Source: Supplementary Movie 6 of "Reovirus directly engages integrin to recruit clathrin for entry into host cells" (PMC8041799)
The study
The authors use atomic force microscopy and confocal imaging to ask whether reovirus interacts with β1 integrin on host cells, and what such contact does to clathrin in the cell.

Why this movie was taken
It is one of a set comparing 400 nm gold nanoparticles with different coatings. This one carries T3SA+ IBM-2 virus, in which two putative integrin-binding motifs of capsid protein λ2 (RGD and KGE) are both changed to TGA. A hollow cantilever holds one nanoparticle against a living CHO cell expressing JAM-A (500 pN at first, then 300 pN), with 2 mM Mn2+. Red: the virus-coated nanoparticle (Alexa 647). Green: clathrin light chain tagged with blue fluorescent protein, recoloured green. The panels are unlabelled; by colour they appear to be red (top left), green (top right), an empty panel (bottom left) and the merge (bottom right). One frame per 2.01 s, about 10 min in total, played about 16x real time. No clock or scale bar is visible in the frames supplied.

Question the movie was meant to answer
Does the clathrin signal near the nanoparticle change during contact, compared with elsewhere in the cell?

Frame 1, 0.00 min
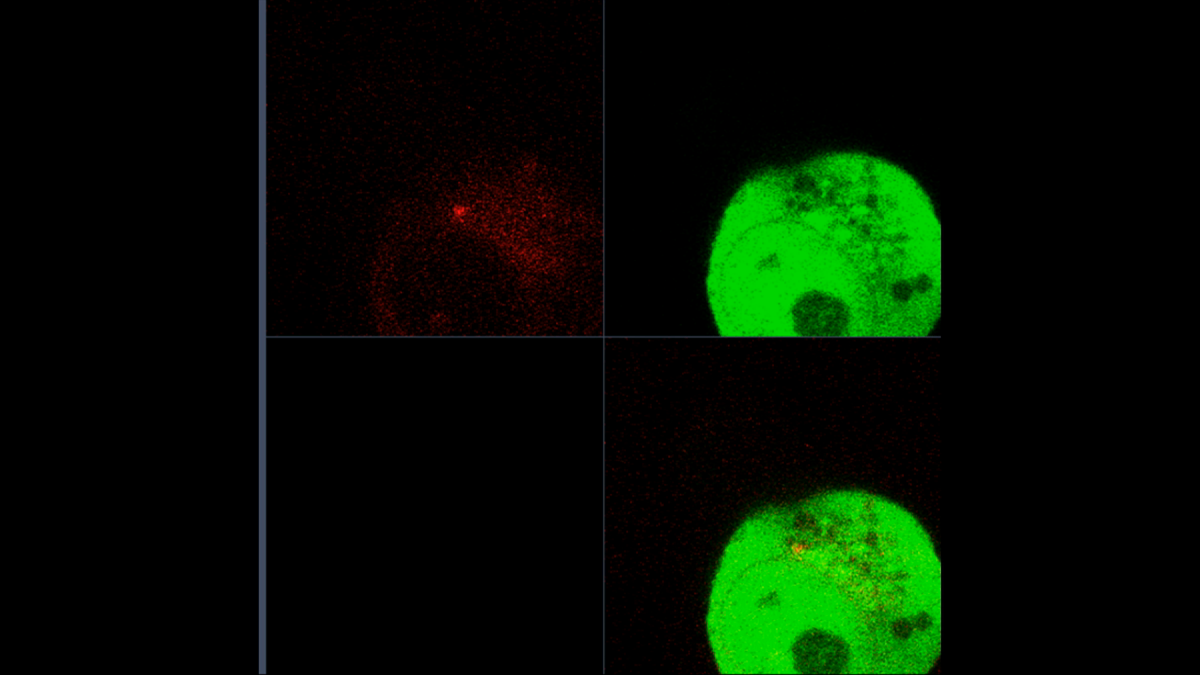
The system is a JAM-A-expressing CHO cell with a virus-coated nanoparticle pressed onto it. In reovirus, σ1 attaches to sialic acid and JAM-A, while λ2 carries the putative integrin-binding motifs. Engaged β1 integrin could signal through its cytoplasmic tail and adaptors to gather clathrin triskelia into a coat. Here both motifs are mutated, so σ1 attachment should remain while λ2-integrin contact is tested; Mn2+ holds integrins in their active, high-affinity form, so inactive receptors are an unlikely reason for a weak response.

At the start, the cell shows no clathrin enrichment at the particle. The compact Alexa 647 spot, taken as the particle, lies over vesicle-rich cytoplasm beside the nucleus, near a shallow notch in the cell edge that may or may not come from the applied force. The weaker far-red haze in the cytoplasm is probably autofluorescence or stray dye.

Tagged clathrin light chain fills the cytoplasm and the nucleus, sparing nucleoli and vacuole-like compartments, and no coated pits stand out. This suggests a large soluble, overexpressed pool, probably including light chain not bound to heavy chain. Much of this signal is near display saturation, so a further rise there could be hidden; the dimmer vesicular region by the particle is more informative.

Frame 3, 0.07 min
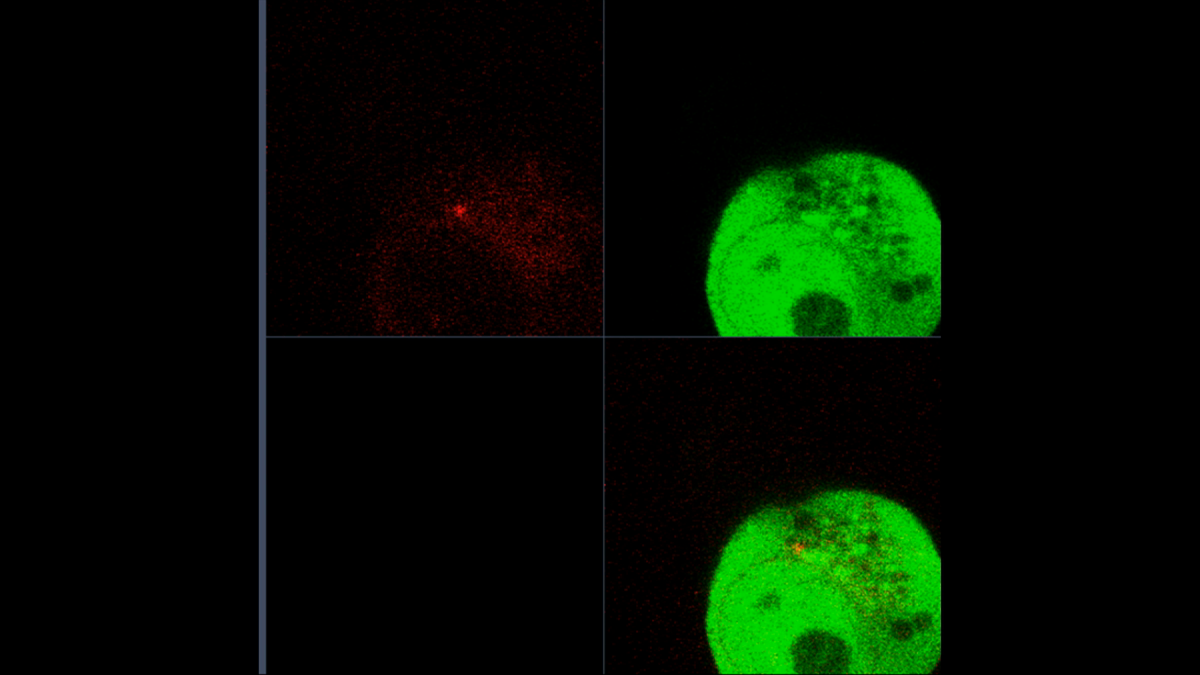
In these first four seconds the cell mounts no visible clathrin response to the particle. The Alexa 647 spot stays in place over the vesicular cytoplasm beside the nucleus, and tagged light chain does not build up around it. This is too early to judge the λ2 mutations: in other mammalian cells, a clathrin coat typically takes tens of seconds to assemble, even when receptors recruit it efficiently.

The light-chain signal instead dims slightly throughout the cell, in the nucleus as well as the cytoplasm, so the near-saturated areas look grainier and the nuclear boundary stands out more. A loss shared by compartments far from the contact is not what local recruitment would produce. It is probably bleaching of the blue fluorescent protein or a small focal shift, which the slightly broader profile of the large nucleolus would fit. Any later change at the particle must therefore be judged against this cell-wide decline.

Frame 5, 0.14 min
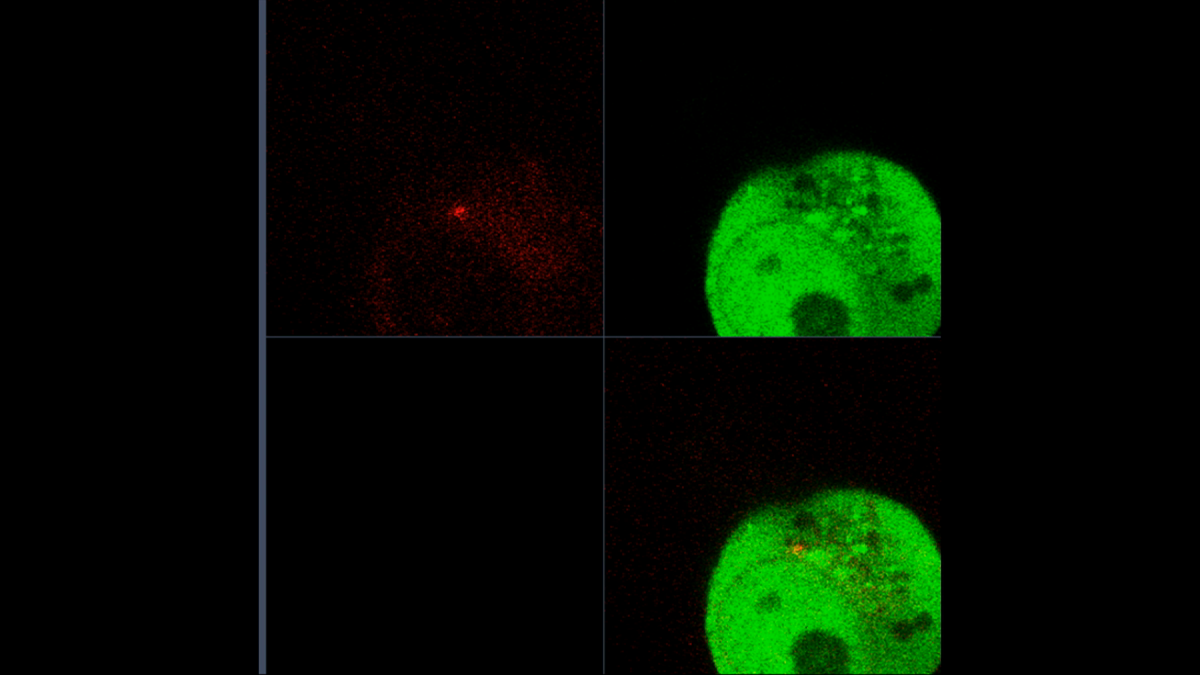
The cell still gathers no visible clathrin at the virus-coated particle after about eight seconds. The Alexa 647 spot stays beside the nucleus, and light chain forms no new focus there. The juxtanuclear patch next to it was already present, so it is not evidence of recruitment.

The light-chain signal keeps fading in both nucleus and cytoplasm, while the cell edge, nucleoli and larger vacuoles keep nearly the same outlines. That favours bleaching over the focal shift I suggested earlier, though a small shift remains possible.

As the soluble pool dims, several juxtanuclear patches stand out better. They are probably clathrin-bearing trans-Golgi or endosomal membranes, although light-chain-rich cytosol squeezed between vacuoles could look similar. They may still be near display saturation, so their greater contrast does not show that they gained clathrin. Small changes among the neighbouring vesicles fit ordinary organelle movement and do not centre on the particle.

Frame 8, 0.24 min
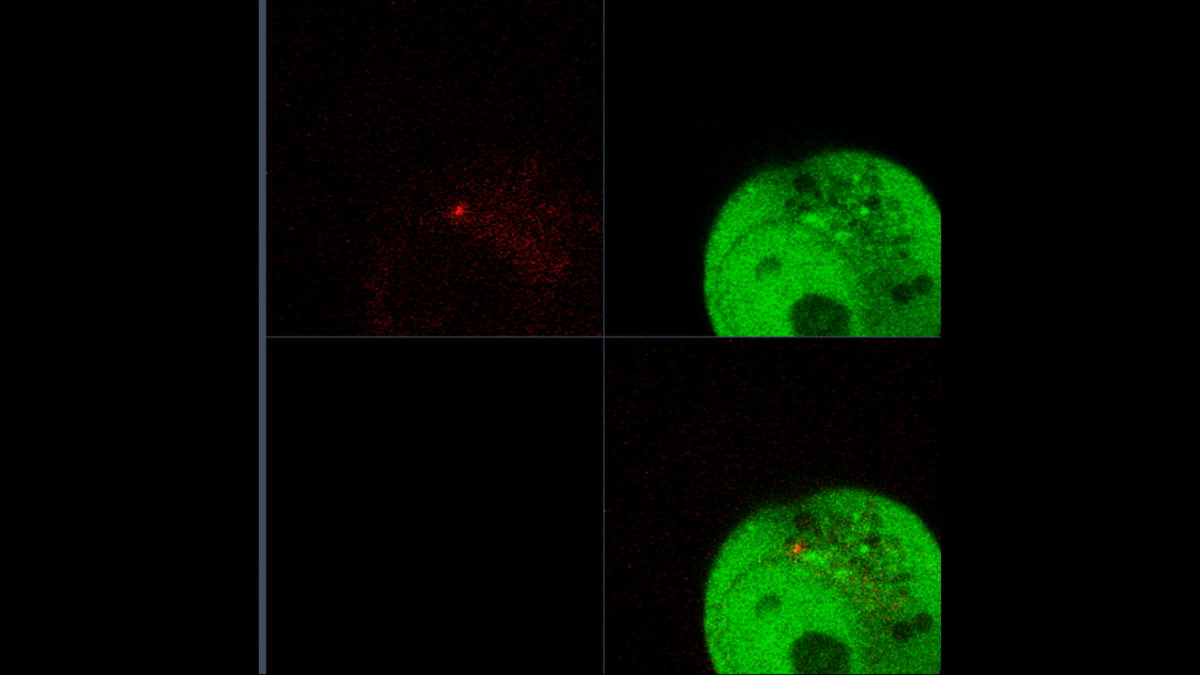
The cell still shows no clathrin recruitment at the virus-coated particle after about 14 seconds. The Alexa 647 spot holds its place beside the nucleus, and light chain does not rise above its surroundings there. Coats can take longer than this to form, so the mutant cannot yet be judged.

Light chain continues to fade in nucleus and cytoplasm alike, as expected from bleaching of a freely diffusing pool. More of the cell now falls below display saturation, so a local gain would be easier to detect.

The juxtanuclear patch nearest the particle persists without growing, while small light-chain-rich spots farther out in the vesicular cytoplasm shift slightly and look more compact. Their persistence as the cytosol dims modestly favours clathrin on trans-Golgi or endosomal membranes over cytosol trapped between vacuoles. Their movement is probably routine trafficking, since it shows no direction toward the contact.

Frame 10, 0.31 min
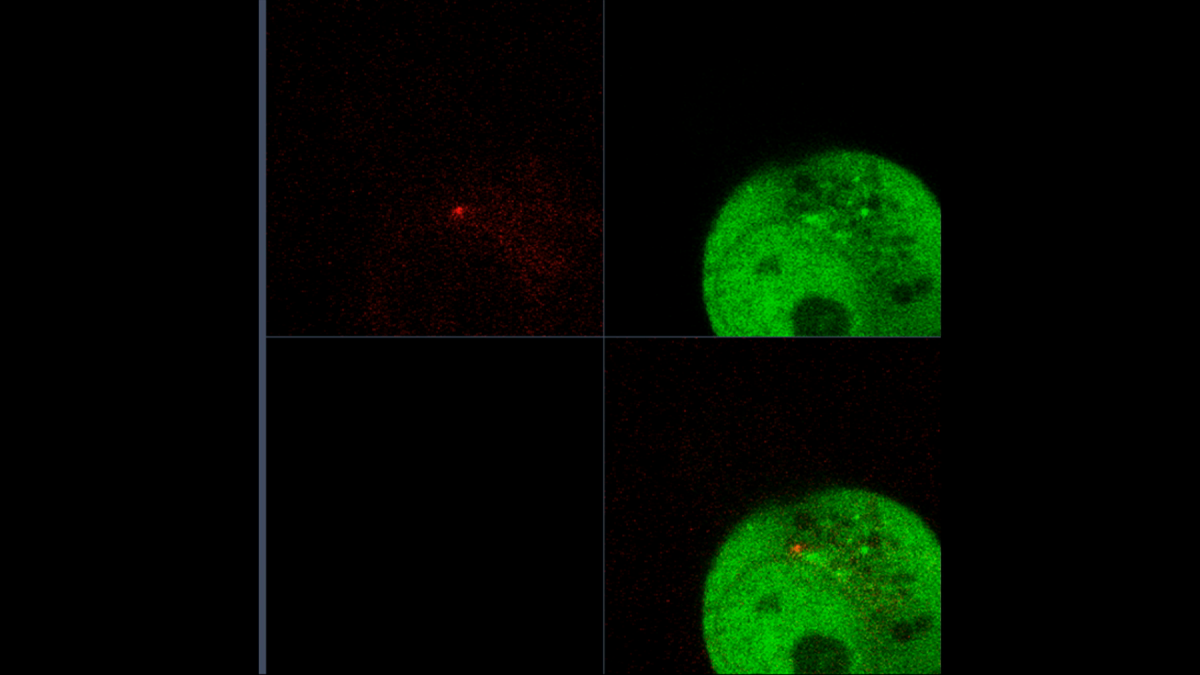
The cell still builds no visible clathrin focus at the mutant virus-coated particle after about 19 seconds. The Alexa 647 spot remains beside the nucleus with no new light-chain signal under or around it. The nearest juxtanuclear patch fades only with the rest of the cell and keeps its contrast over the cytosol, so it neither recruits nor loses clathrin. Contact is still short relative to coat assembly, so this does not yet show that losing the λ2 motifs blocks a response.

Light chain dims again in both nucleus and cytoplasm, consistent with continued bleaching. Meanwhile the cell is slowly changing shape: the flank where the nucleus lies closest to the edge has crept outward since contact began, by more than half the width of the particle's image. Swelling, or cytoplasm pushed sideways under the pressing cantilever, could do this; a slightly wider slice through the cell could look similar. The compact spot farther out in the vesicular cytoplasm keeps its place and contrast, as a clathrin-bearing endosome or trans-Golgi element probably would.

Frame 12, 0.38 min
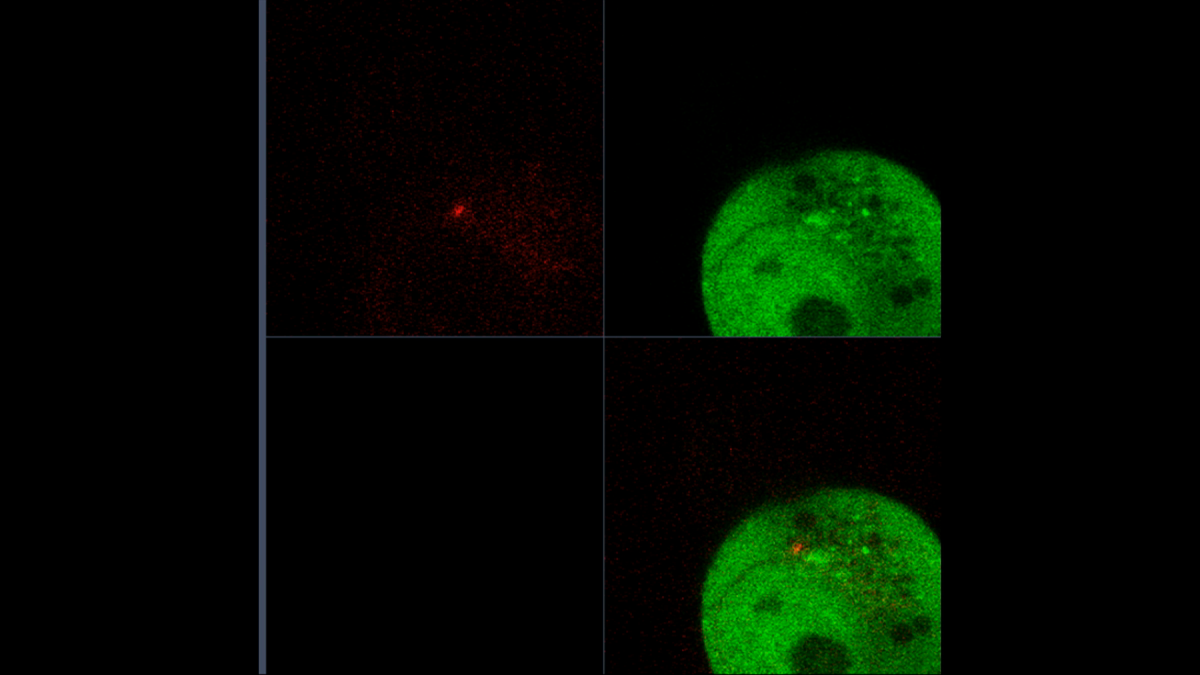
The cell still concentrates no clathrin at the virus-coated particle after about 23 seconds. The Alexa 647 spot keeps its place, and the light chain beneath it stays no brighter than the surrounding cytoplasm. The neighbouring juxtanuclear patch keeps steady contrast as the cytosol around it fades, as clathrin already held on trans-Golgi or endosomal membranes would. The nucleus-side flank edges outward a little further, so the cell is still slowly bulging or spreading.

Soluble light chain keeps dimming in nucleus and cytoplasm, and a thin dark arc now separates the two pools more clearly. This is probably the nuclear envelope and adjoining ER excluding the protein. The strong nuclear pool fits free light chain, since the fusion is roughly 50 kDa and could slowly pass nuclear pores, whereas whole triskelia are too large to diffuse through.

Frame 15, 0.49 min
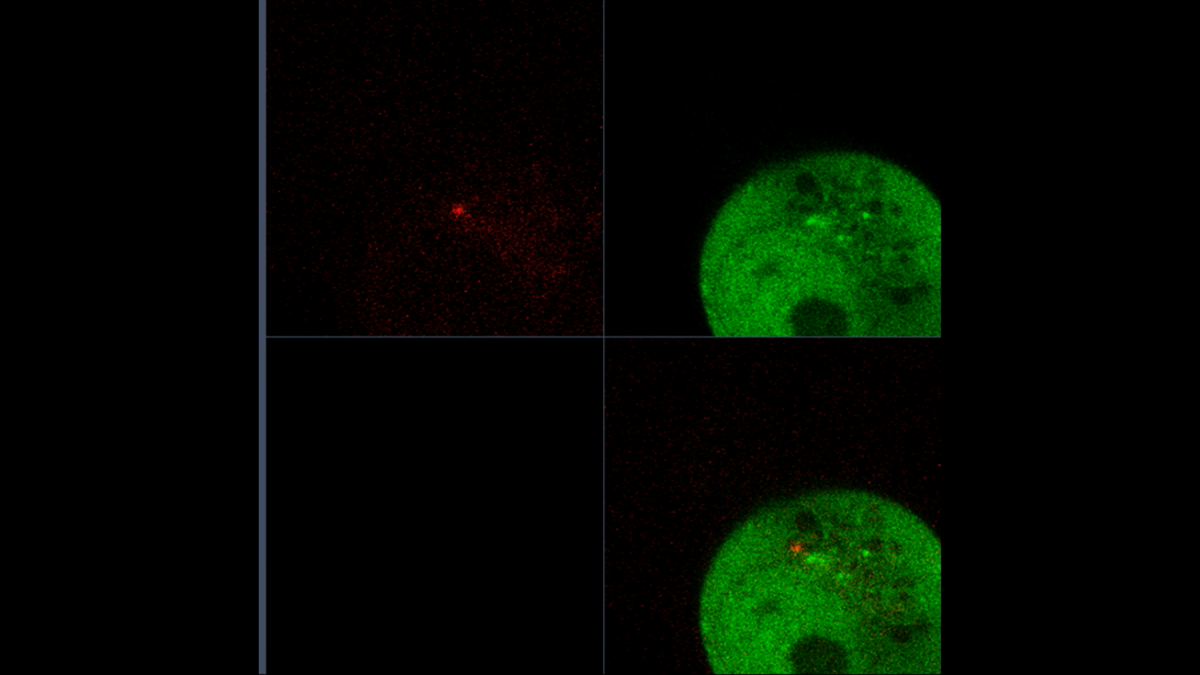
The cell still forms no clathrin focus at the mutant virus-coated particle after about 29 seconds, but it is visibly under strain. The flank beside the nucleus now stands farther out than at the start by about the width of the particle's image, and the notch near the particle has filled in, so the margin looks smoothly rounded. The cell is probably swelling, or spreading sideways as the cantilever presses on it. The blurring nuclear boundary and paired vacuoles suggest that a different slice is also being imaged.

The Alexa 647 spot stays beside the nucleus, and light chain beneath it does not rise above the surrounding cytoplasm. Both juxtanuclear patches gain a little contrast together without spreading toward the particle, so this is more likely a focus or shape change than recruitment. Light chain dims in nucleus and cytoplasm alike, as bleaching would produce. Some coats could form within this time, but the contact is still too short to call the mutant unresponsive.

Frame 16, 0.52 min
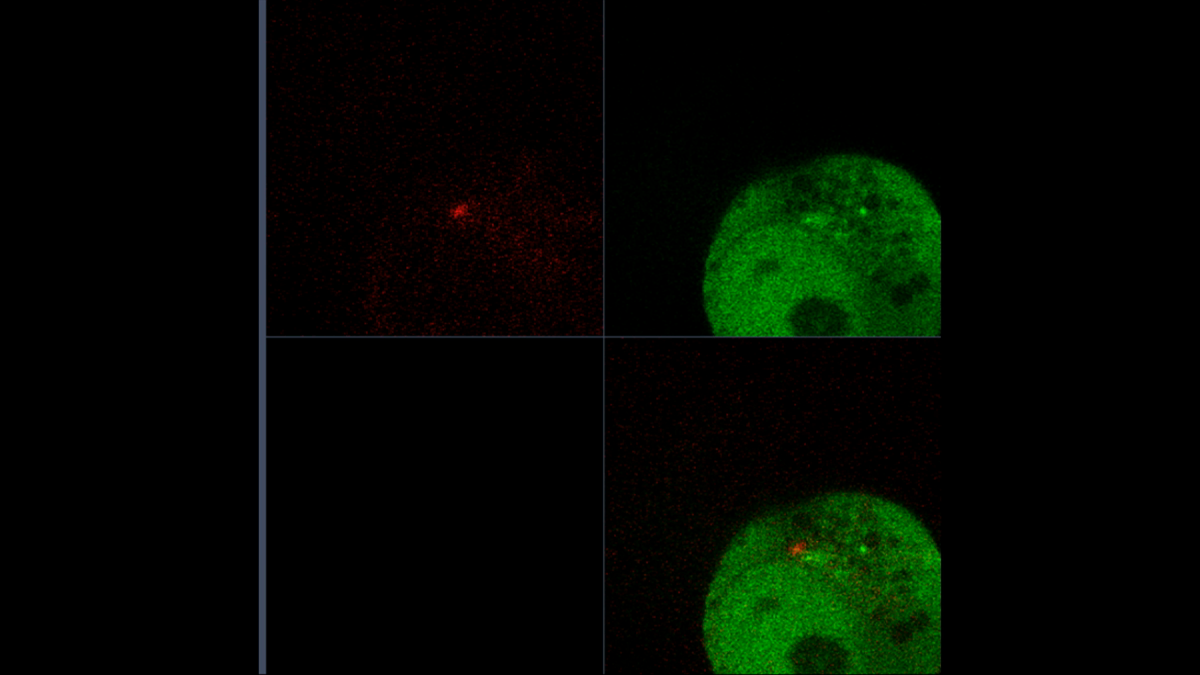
The cell's plasma membrane ruptures within this two-second frame, and soluble light chain escapes into the medium. A diffuse cloud of light-chain signal appears outside the flank beside the nucleus, where the medium had been dark. In the same frame the cytoplasm along that flank loses roughly 30-45% of its signal, while the nucleus loses only about 10%. The bulged flank draws back and the notch returns, as a swollen cell would deflate. Bleaching or focus drift could not put new signal in the medium.

The cloud lies about a third of the visible cell width from the particle, so the breach is probably on or near that flank, perhaps above or below the imaged plane. Pressing force, a burst bleb or light damage could each be responsible; the movie does not show which, nor whether the force changed now.

The compact spot keeps its contrast as cytosol drains, which favours clathrin held on a membrane. The juxtanuclear patches lose some contrast. The Alexa 647 spot stays in place at the same strength, so the particle remains held, with no light chain gathering at it.

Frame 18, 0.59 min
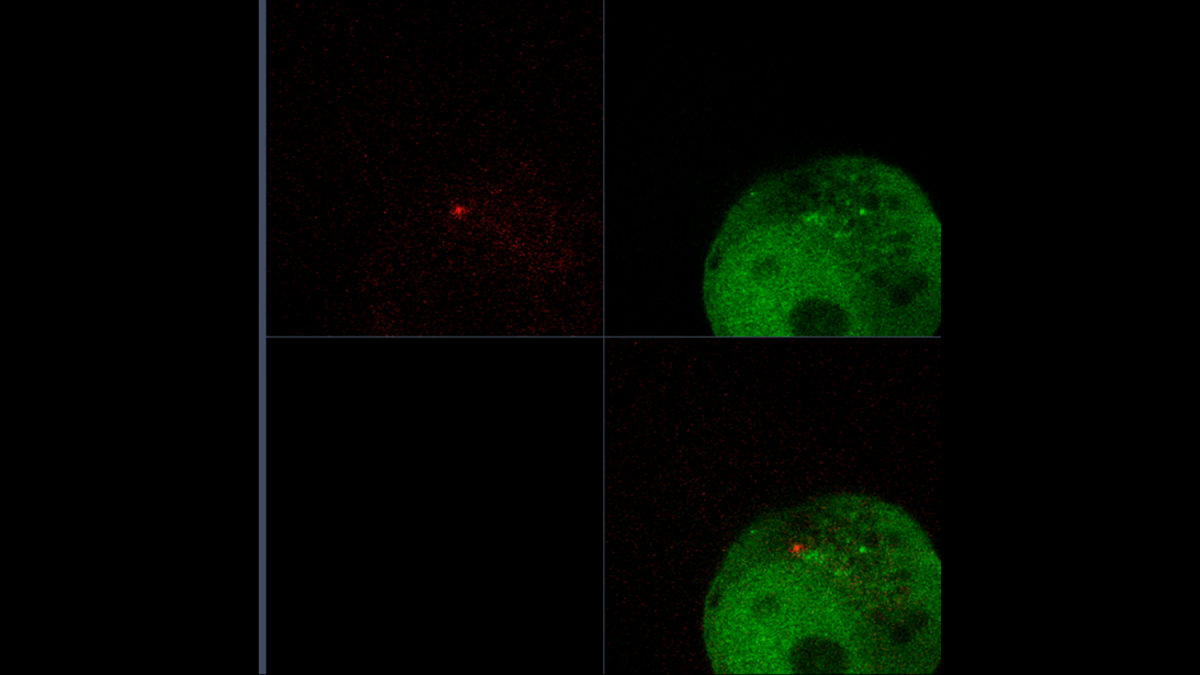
The ruptured cell keeps losing its cytosol. Over these four seconds the cytoplasm along the nucleus-side flank loses another third of its light chain and the depletion spreads into the cytoplasm beyond the vesicles, while the nucleus barely dims. The cloud in the medium thins to less than half as it diffuses away, so escape is already slowing or the cloud is dispersing faster than it is fed. The nucleus holds its pool because protein must first pass the nuclear pores.

Membrane-bound clathrin stays behind. Against the emptying cytosol, the compact spot stands out sharply and the nearest juxtanuclear patch looks granular, better fitting clathrin on clustered trans-Golgi or endosomal membranes than trapped cytosol. A small spot at the cell margin also becomes clear; it was already there before the rupture, so it is a pre-existing coated pit or peripheral endosome.

The Alexa 647 spot has not moved and no clathrin focus forms there. With its soluble clathrin leaving, the cell is losing the material from which a new coat would be built.

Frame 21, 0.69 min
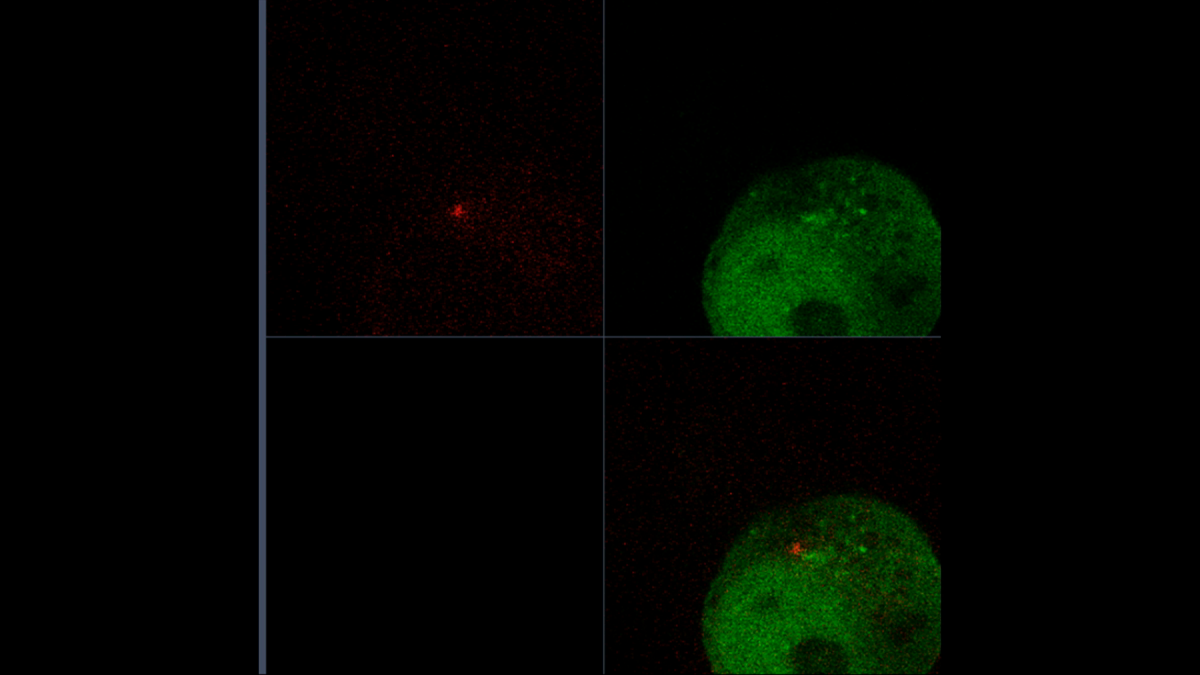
The cell goes on draining: cytoplasm on the nucleus-side flank and around the paired vacuoles loses about a third of its light chain in six seconds, against about a sixth in the nucleus. The emptying has now spread across to the far side of the cell, so the vacuoles there lose the bright cytosol that outlined them. The cloud in the medium has nearly gone. Leakage of the soluble pool on top of bleaching explains this better than a change of slice, because the particle's Alexa 647 spot keeps its place and strength.

Clathrin on membranes resists the loss. The compact spot, the nearest juxtanuclear patch, several small endosome-like puncta and the marginal spot all remain, without clustering toward the particle.

No clathrin focus forms at the particle after about 41 seconds of recording. That overlaps the time many coats need, but a cell that has just lost much of its cytosol may be unable to build one, so this absence cannot be assigned to the λ2 mutations.

